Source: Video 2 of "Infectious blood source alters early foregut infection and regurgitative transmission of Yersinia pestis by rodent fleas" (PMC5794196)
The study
The authors feed fleas blood from different rodents containing the plague bacterium Y. pestis, then examine where the blood meal and bacteria are in the digestive tract and how well the fleas transmit. Swallowed blood passes through the esophagus and the proventriculus (a valve in the foregut) into the midgut.

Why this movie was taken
24 h after the infectious meal, fleas were scored for red blood in the esophagus beyond its junction with the proventriculus. This flea was scored as having none; a companion movie shows a flea that had it. It is an intact, living Xenopsylla cheopis infected with Y. pestis KIM6+ (pAcGFP1). Whether it fed on mouse or rat blood is not stated. It was chilled on ice for 5-10 min, placed in PBS under a coverslip, left about 1 min at room temperature, then watched for 3-5 min. Single panel, apparently ordinary transmitted light in natural colour; bacterial GFP is not shown. Real time, 10 s (251 frames). No clock, scale bar or labels.

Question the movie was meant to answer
Is there any movement of the proventriculus or midgut in this flea, and if so, what kind?

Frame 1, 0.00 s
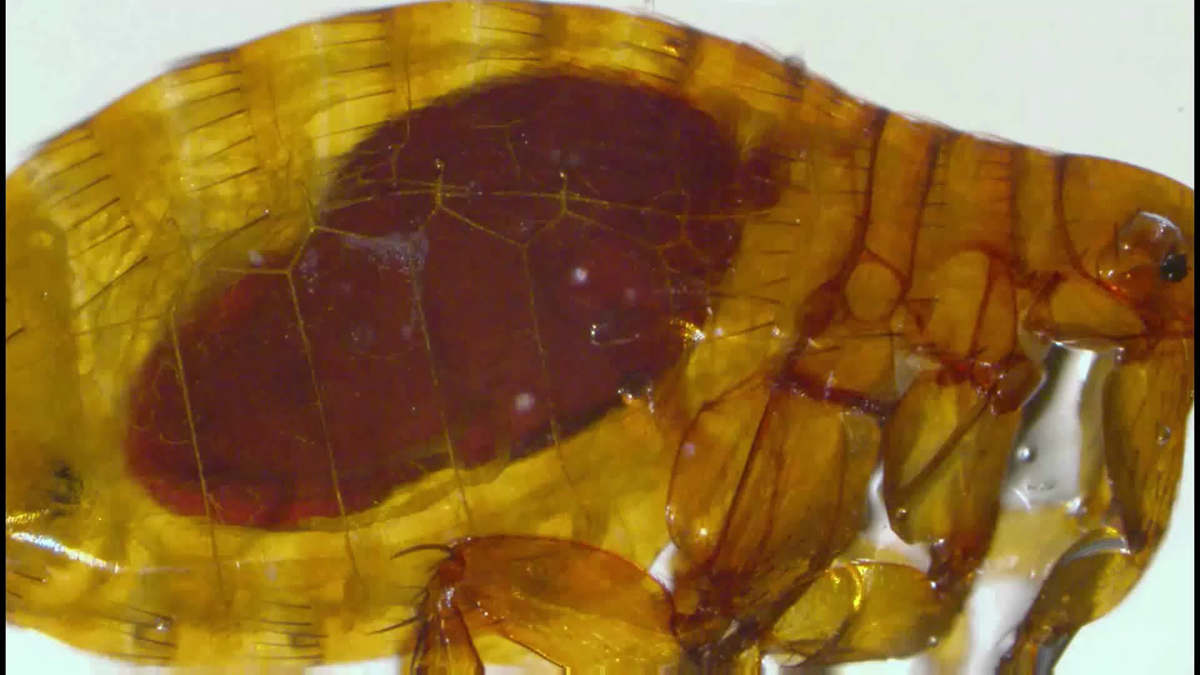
This flea's midgut is a distensible, muscle-wrapped sac that stores and digests blood, and 24 h after the infectious meal it still holds a large volume. The meal shows through the cuticle as a dark mass filling much of the front and middle of the abdomen, redder at its rear and lower margins, where the blood layer is probably thinner. Air-filled tracheae branch across it, supplying oxygen to the gut and surrounding tissues. The sac has a waist in its rear half, stepped in along the back and notched on the belly side, so circular muscle is probably already contracted there.

Toward the head, the midgut narrows to a small dark lobe, probably the region where it meets the proventriculus. The valve itself is not clearly resolved. From other work, the proventriculus carries inner rows of spines and opens and closes rhythmically as blood is taken up; its pulsations, with midgut peristalsis, mix the meal, and *Y. pestis* aggregates form on and between the spines and can interfere with feeding and allow reflux into the esophagus (PMC12654628).

Here no red column is visible running forward through the thorax, which fits this flea's score and suggests that the blood is being held behind the valve. One frame cannot tell whether the waist is moving, or in which direction. The test is whether the waist, the midgut wall or the valve region moves, and whether any blood moves forward as it does.

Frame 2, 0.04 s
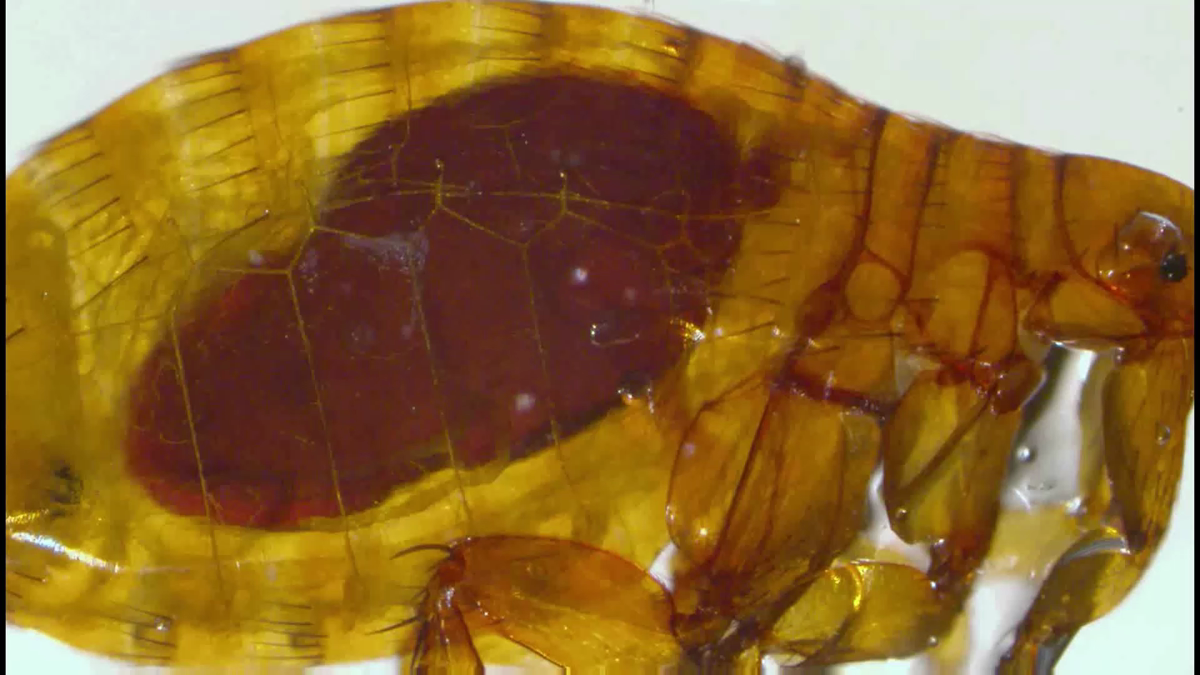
The midgut and valve region do not visibly move over this 0.04 s. The blood mass keeps its outline, including the waist in its rear half, the tracheae lying over it hold their positions, and the small dark lobe at the front of the midgut barely changes. No blood appears in the thorax ahead of it.

The waist shows that the gut wall is contracted in one place, but not whether that contraction is travelling. Visceral muscle in insects generally takes a sizeable fraction of a second or longer to shorten and relax, so a single frame interval would catch only a sliver of any contraction. The recent chilling could also be slowing both the muscle and its nervous drive, although the flea has had some time to rewarm. A held constriction and a slowly moving ring both remain possible, and telling them apart needs a comparison over seconds.

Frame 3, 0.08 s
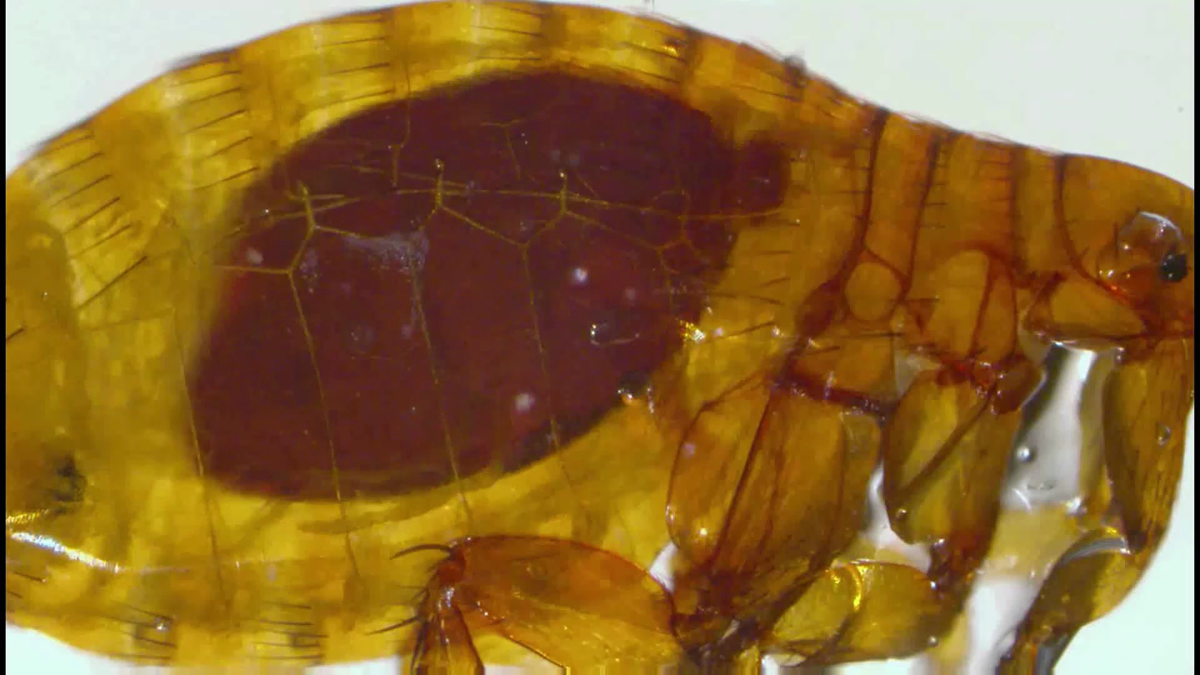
The midgut is active: it now holds a quite different shape, short and rounded, with its rear wall about a tenth of the blood mass's length nearer the head and its waist gone. The upper rear margin bulges outward, and most of the thin red rear margin has darkened, as expected if blood is packed into a deeper layer. Longitudinal and circular visceral muscle in the rear has probably shortened and shifted blood toward the head and back. The body wall, legs and main tracheae hold their places, so the gut is moving inside a still flea.

The change is too large for one frame interval. The rear wall has shifted and the waist has vanished together, whereas visceral muscle should need many frames for either. Frames are probably missing here, so the squeeze itself was not seen and its speed cannot be judged.

The small front lobe looks darker and fuller, suggesting that blood is being pressed toward the valve, although it may simply be at another point in a cycle of its own. No blood appears in the thorax, so there is no visible reflux.

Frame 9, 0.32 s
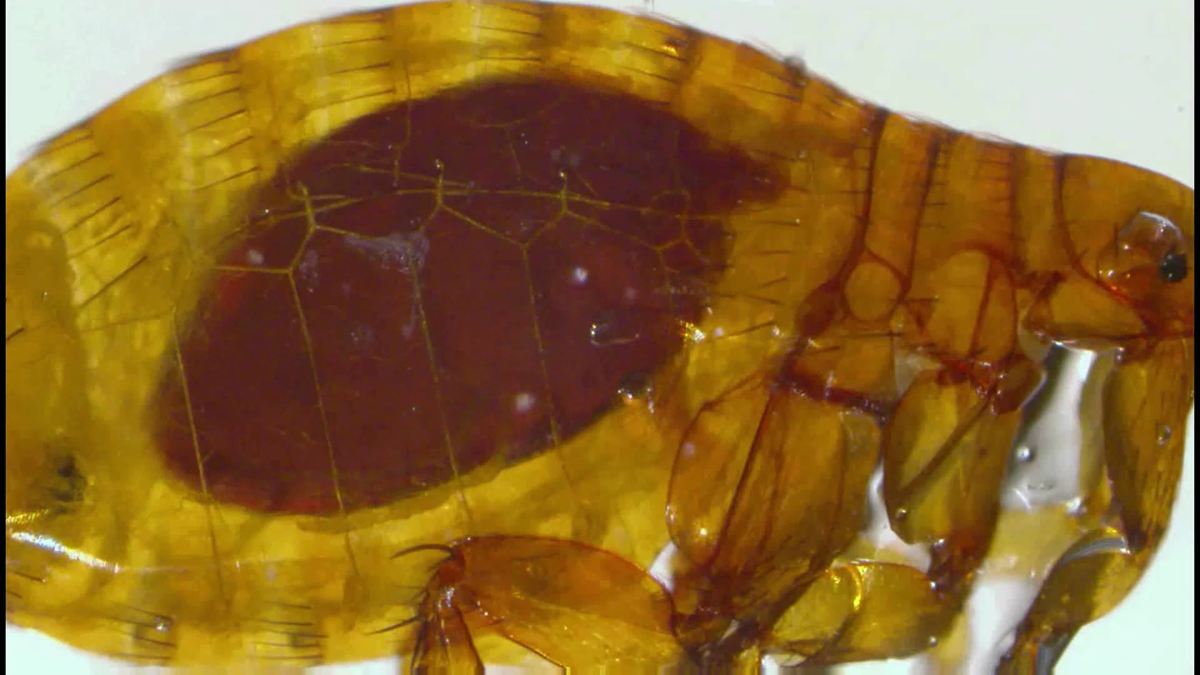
The rear midgut is refilling after its forward squeeze, while the front end narrows, so blood is probably moving back toward the tail. The rear wall shifts backward progressively over about a quarter of a second, its lower corner bulging under the rearmost trachea. The upper margin flattens and the thin red rim returns along the rear and lower edges as blood spreads into shallower layers there.

At the front, the blunt lobe tapers to a cone whose tip stays near the same place. Circular muscle there may be contracting and pushing blood rearward as the posterior wall relaxes. Passive draining of the lobe as pressure falls would look similar. Proventricular pulsing could contribute, but the valve is still not resolved.

The body wall and main tracheae stay in place, and no blood appears in the thorax. Blood is therefore sloshing within the midgut, without visible reflux. The return is more gradual than the squeeze appeared, although the squeeze's true speed remains uncertain.

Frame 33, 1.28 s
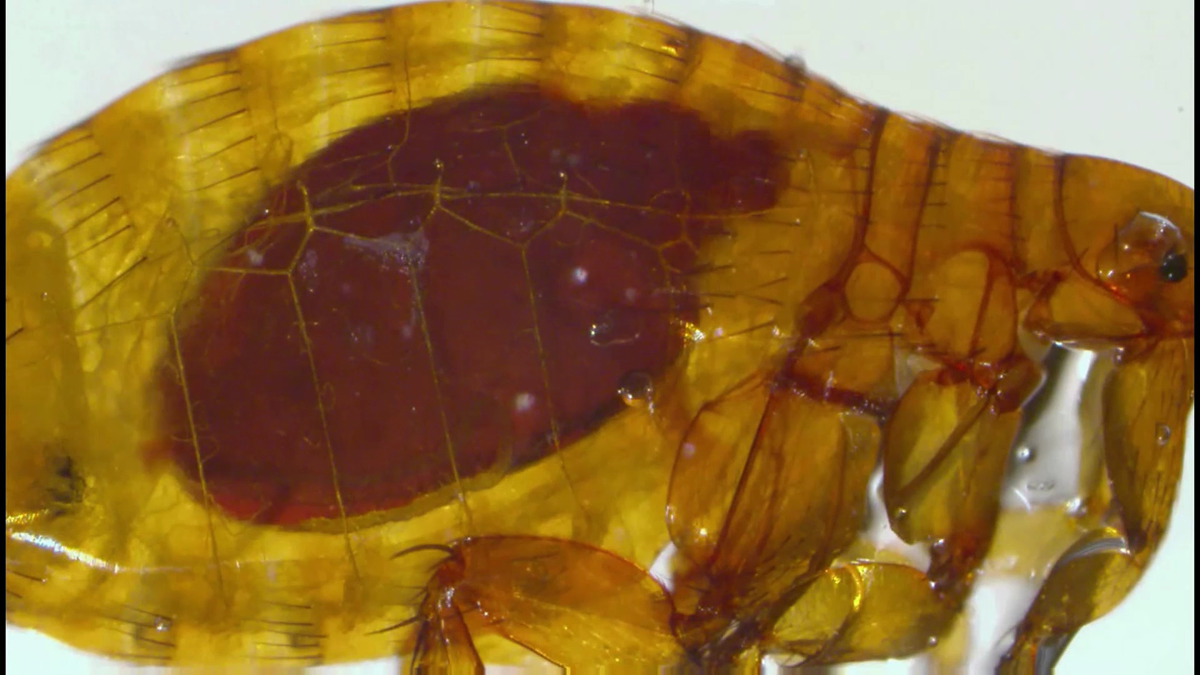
The front of the midgut is contracting rhythmically, repeatedly reshaping the blood-filled lobe next to the presumed valve region. The lobe goes from a cone to a rounded knob set off by a neck, shrinks, broadens, rounds up again, tapers to a cone by about 1.1 s and is a blunt knob once more by 1.28 s. This repeated local pinching favours active circular muscle over the passive draining I considered earlier, although pulsing of the unresolved proventriculus could contribute.

The rest of the midgut moves more slowly, and both its ends now start to contract. The rear wall extends tailward until about 1.1 s, then from about 1.2 s draws forward, leaving a small red nipple at its lower corner, so circular muscle is probably tightening close to the tail end. By 1.28 s a new indentation marks the upper wall behind the front lobe, probably a second ring of contraction. Either may belong to a peristaltic wave, but their direction of travel is not yet clear.

The lobe's tip advances little, and no blood appears in the thorax. The contractions are therefore mixing and shifting blood within the midgut, with no visible reflux past the valve.

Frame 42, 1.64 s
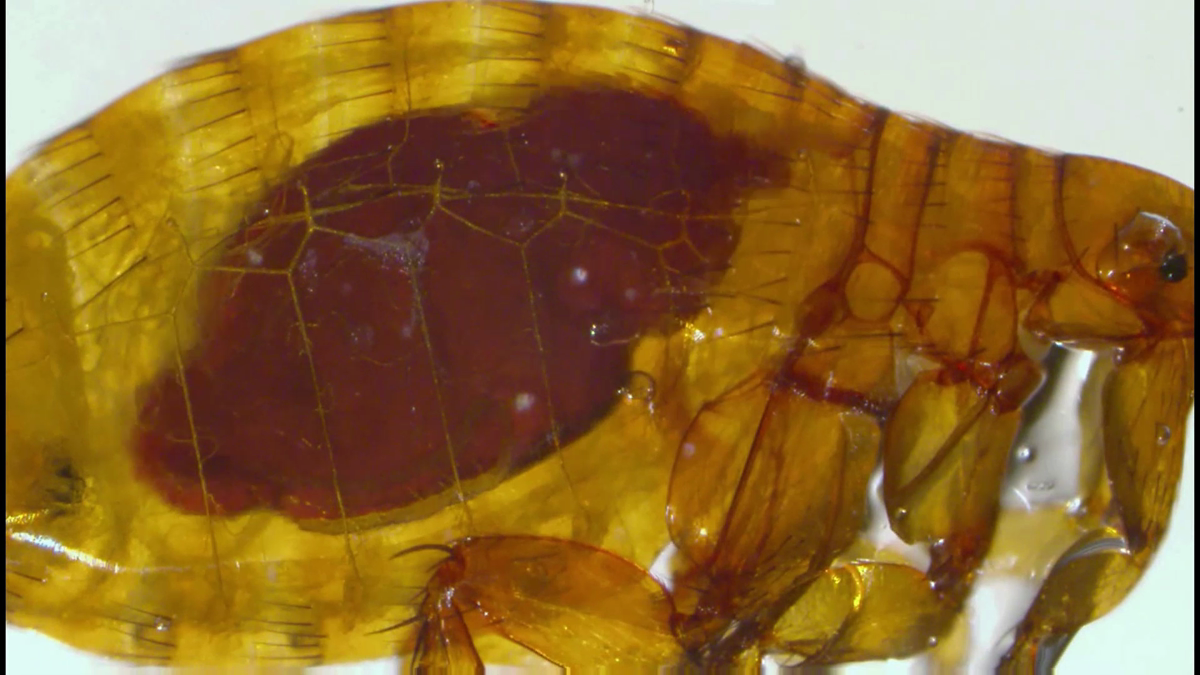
Two rings of circular-muscle contraction are now travelling toward each other along the midgut. The front ring runs tailward: the indentation in the upper wall moves back progressively by roughly an eighth of the blood mass's length, and a matching notch deepens in the lower front wall, as expected if the constriction encircles the gut.

The rear ring runs toward the head. It starts at the tail end, where it first leaves only a small red nipple behind it. As it moves forward the nipple refills into a blunt red pouch, while the wall just ahead of the pouch sinks in above and below. By 1.64 s this constriction is about an eighth of the blood mass's length from the tail. Blood between the two rings is being squeezed from both sides, and some is probably slipping through each into the segment just left, since the front chamber and the rear pouch both swell.

The small front lobe pulses separately. It is pinched almost into a separate knob by 1.40 s, then narrows, and by 1.60-1.64 s it is a cone continuous with the swelling front chamber. Despite this, no blood appears in the thorax, so there is still no visible reflux.

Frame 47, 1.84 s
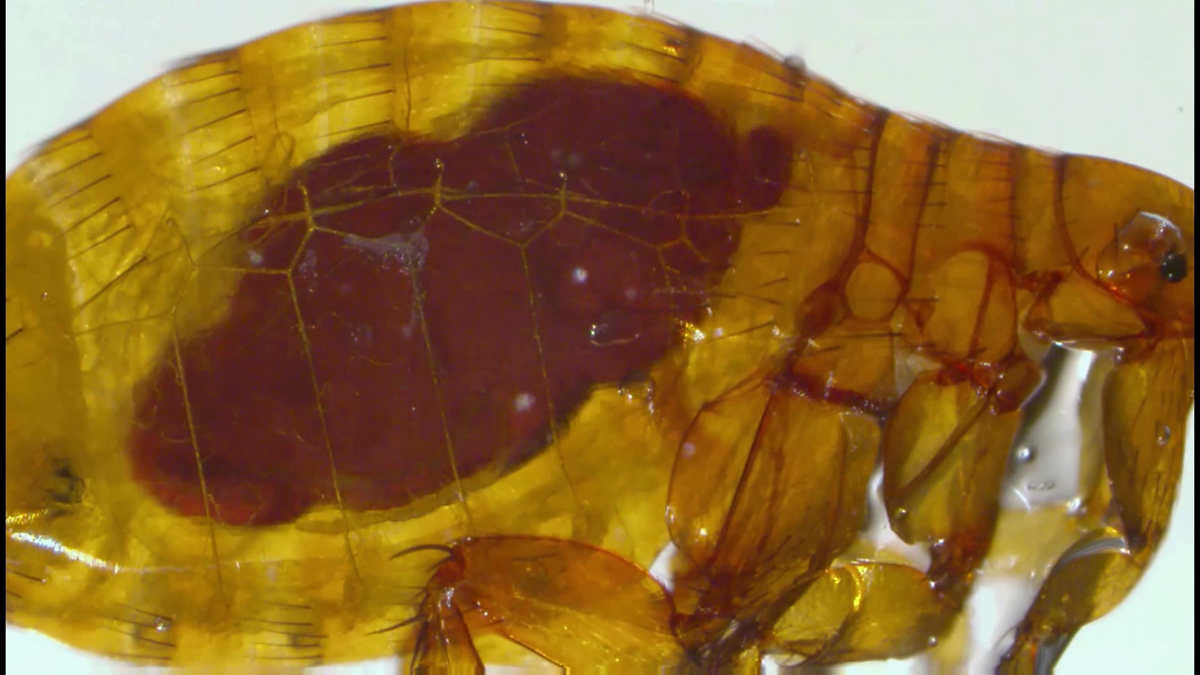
Both peristaltic rings keep closing on each other. In 0.2 s the tailward ring's indentation in the upper wall deepens and moves back by roughly a twelfth of the blood mass's length, and its lower notch shifts back with it. The headward ring advances at a similar pace: the concave part of the upper rear wall and the notch beside the rear pouch both move toward the head, and the constriction now lies about a fifth of the blood mass's length from the tail. The rear wall therefore carries an active second constriction, with blood refilling the pouch it leaves behind.

Near the head, the front chamber bulges upward and downward into the space the tailward ring has just left. Circular muscle there is probably relaxing and refilling, with some blood slipping back through the wide, unclosed lumen. Opposed waves this leaky would churn the meal more than clear it.

The front lobe changes from a cone back to a rounded knob behind a narrow neck, about 0.4 s after its last pinch, so it cycles faster than the body waves. Its tip barely advances, and no blood enters the thorax even as the chamber behind it fills.

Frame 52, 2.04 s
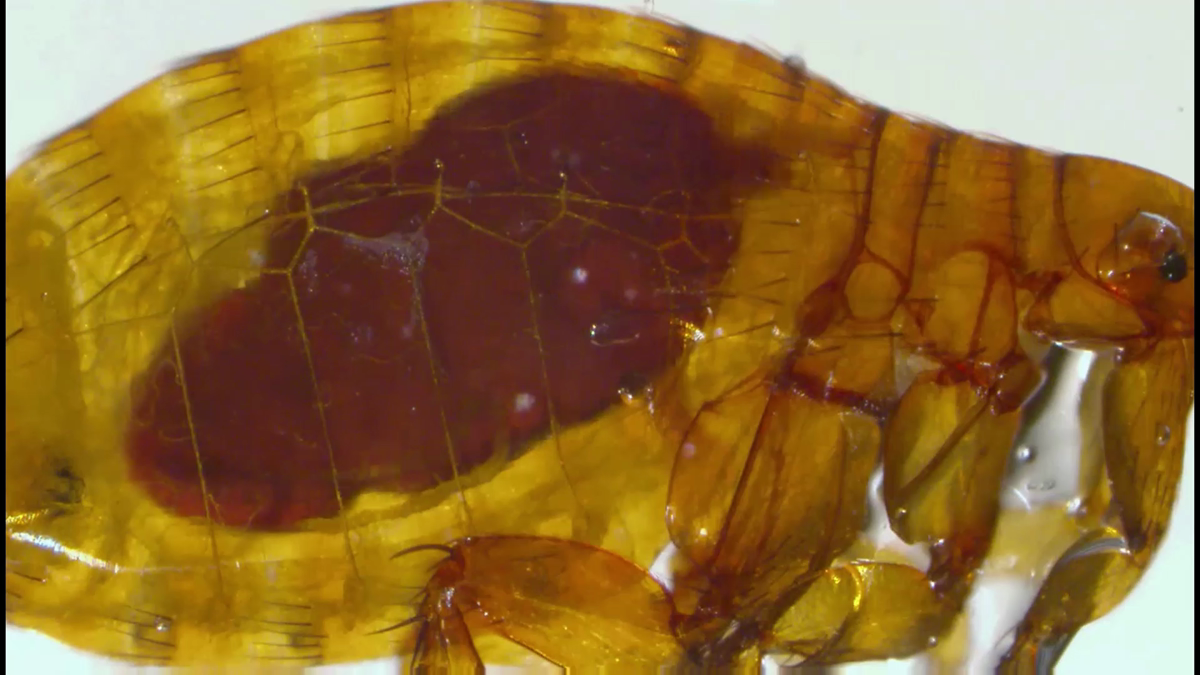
The two peristaltic rings approach each other in the rear half of the midgut. The tailward ring's upper indentation moves back again, leaving a step in the wall, while the segment nearer the head refills and its earlier lower notch smooths out. The headward ring has left the tail: its upper constriction and the notch ahead of the rear pouch have both moved farther toward the head, and the pouch swells as relaxing gut behind it refills. About a quarter of the blood mass's length now separates the two constrictions along the back. Blood caught between them is probably escaping both ways, because neither ring closes the lumen.

The front lobe empties separately: within about 0.2 s the rounded knob shrinks to a small, blurred cone, probably because its circular muscle contracts and returns blood to the front chamber. A faint dark streak now lies just ahead of its tip. This could be the valve region coming into view or a thin trace of blood, but no distinct red column extends into the thorax, so reflux is still not evident.

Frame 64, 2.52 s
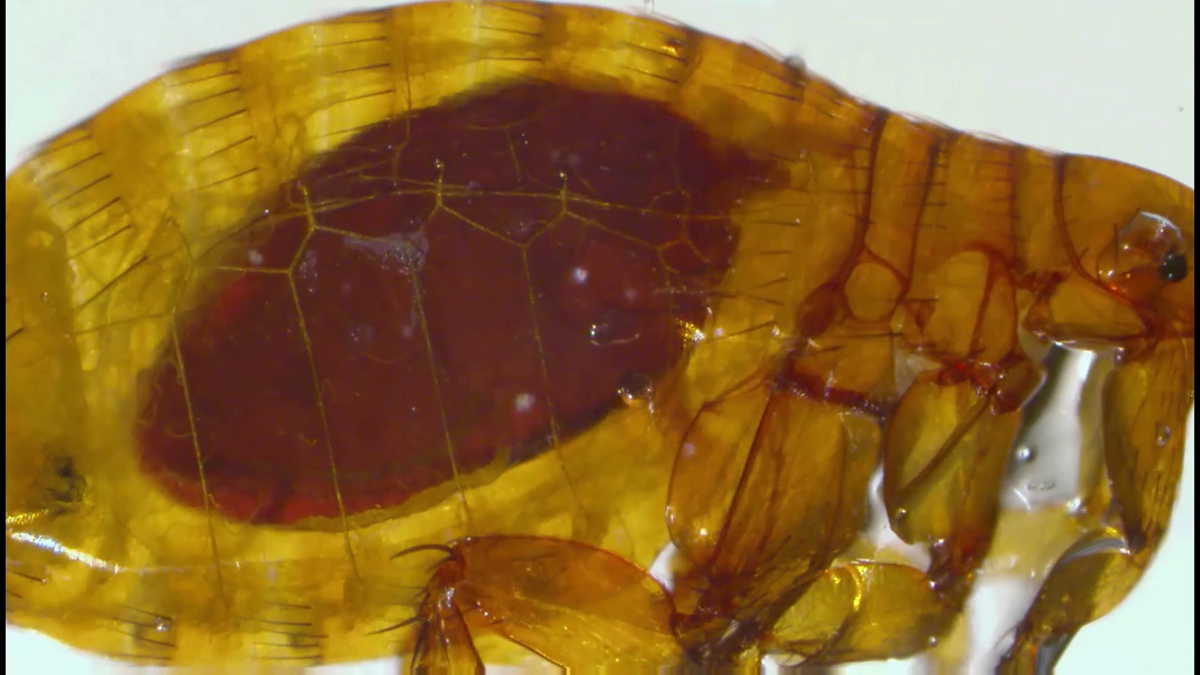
The two peristaltic rings meet and extinguish each other. At about 2.2 s the tailward and headward constrictions merge into one waist, roughly two-fifths of the blood mass's length from the tail. Within about 0.2 s that waist fades, and neither ring continues beyond it. By 2.52 s the blood mass is a nearly smooth oval: its middle has bulged out above and below, the rear wall has drawn slightly forward and the rear pouch has lost its distinct shape. Mutual extinction is what travelling contractions do if the muscle just behind each is briefly unable to contract again, so refractory muscle is a likely cause, although no electrical activity is recorded. The meeting pushes blood together from both ends and then releases it, which would mix the meal without moving it toward the hindgut.

The front lobe completes another cycle: it fills from a small cone to a necked knob by 2.20-2.28 s, then shrinks to a cone by 2.44-2.52 s. Knobs near 1.40, 1.84 and 2.28 s suggest roughly 2.3 pulses per second, continuing even as the body waves end. The faint streak ahead of the lobe has not become a red column in the thorax, so reflux remains unseen.

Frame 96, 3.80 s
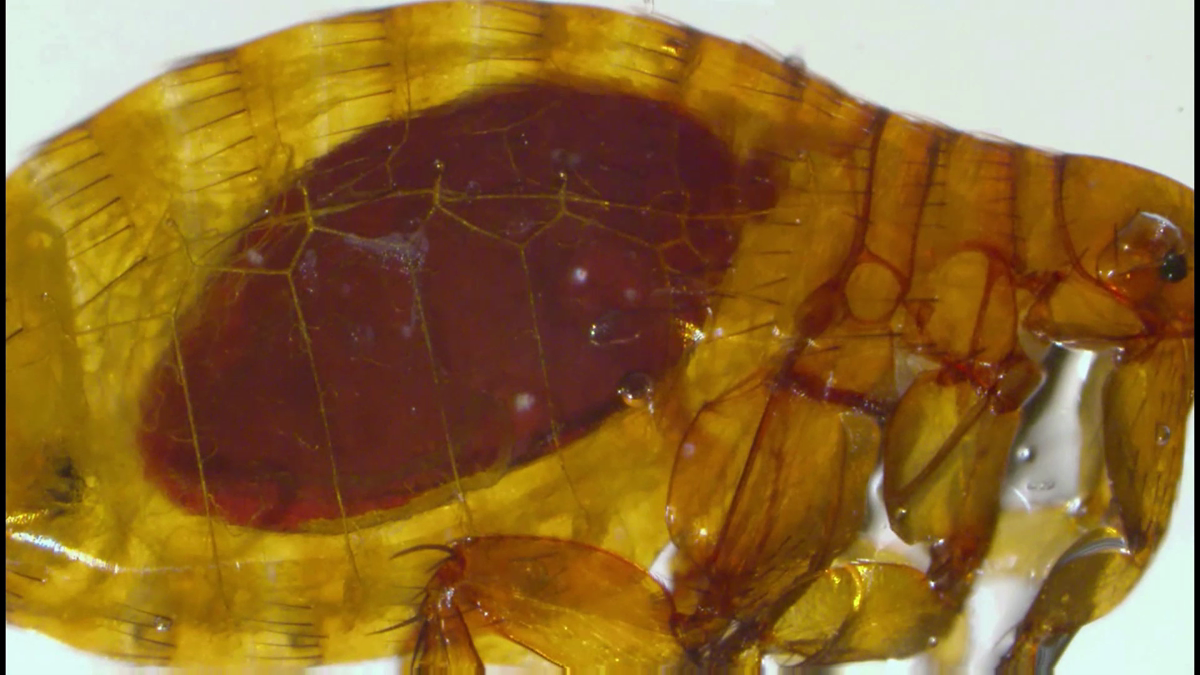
The midgut body is now in a quiet phase, while its front lobe keeps pulsing. For about 1.3 s the main blood mass stays a nearly smooth oval: no new ring or notch travels along it, and the rear wall and red rim shift only slightly. The large peristaltic waves therefore look intermittent, with relaxed pauses between them.

The lobe, by contrast, rounds into a necked knob near 2.72, 3.16 and 3.60 s and shrinks to a cone or stub between. With the earlier knobs, this gives a steady period near 0.45 s, or about 2.2 pulses per second. Each knob closes in order: the neck pinches first, and the rest shrinks about 0.05 s later toward the valve end, so a small contraction probably runs headward through the lobe on every beat. Because the rhythm persists without the body waves, the lobe probably has its own drive, perhaps from local muscle at the midgut-valve junction or from proventricular pulsing, which the frames cannot separate.

Such a pinch would press blood toward the valve, yet no red column forms in the thorax. The blood probably slips back through the neck or reaches no farther than the unresolved valve, and reflux remains unseen.

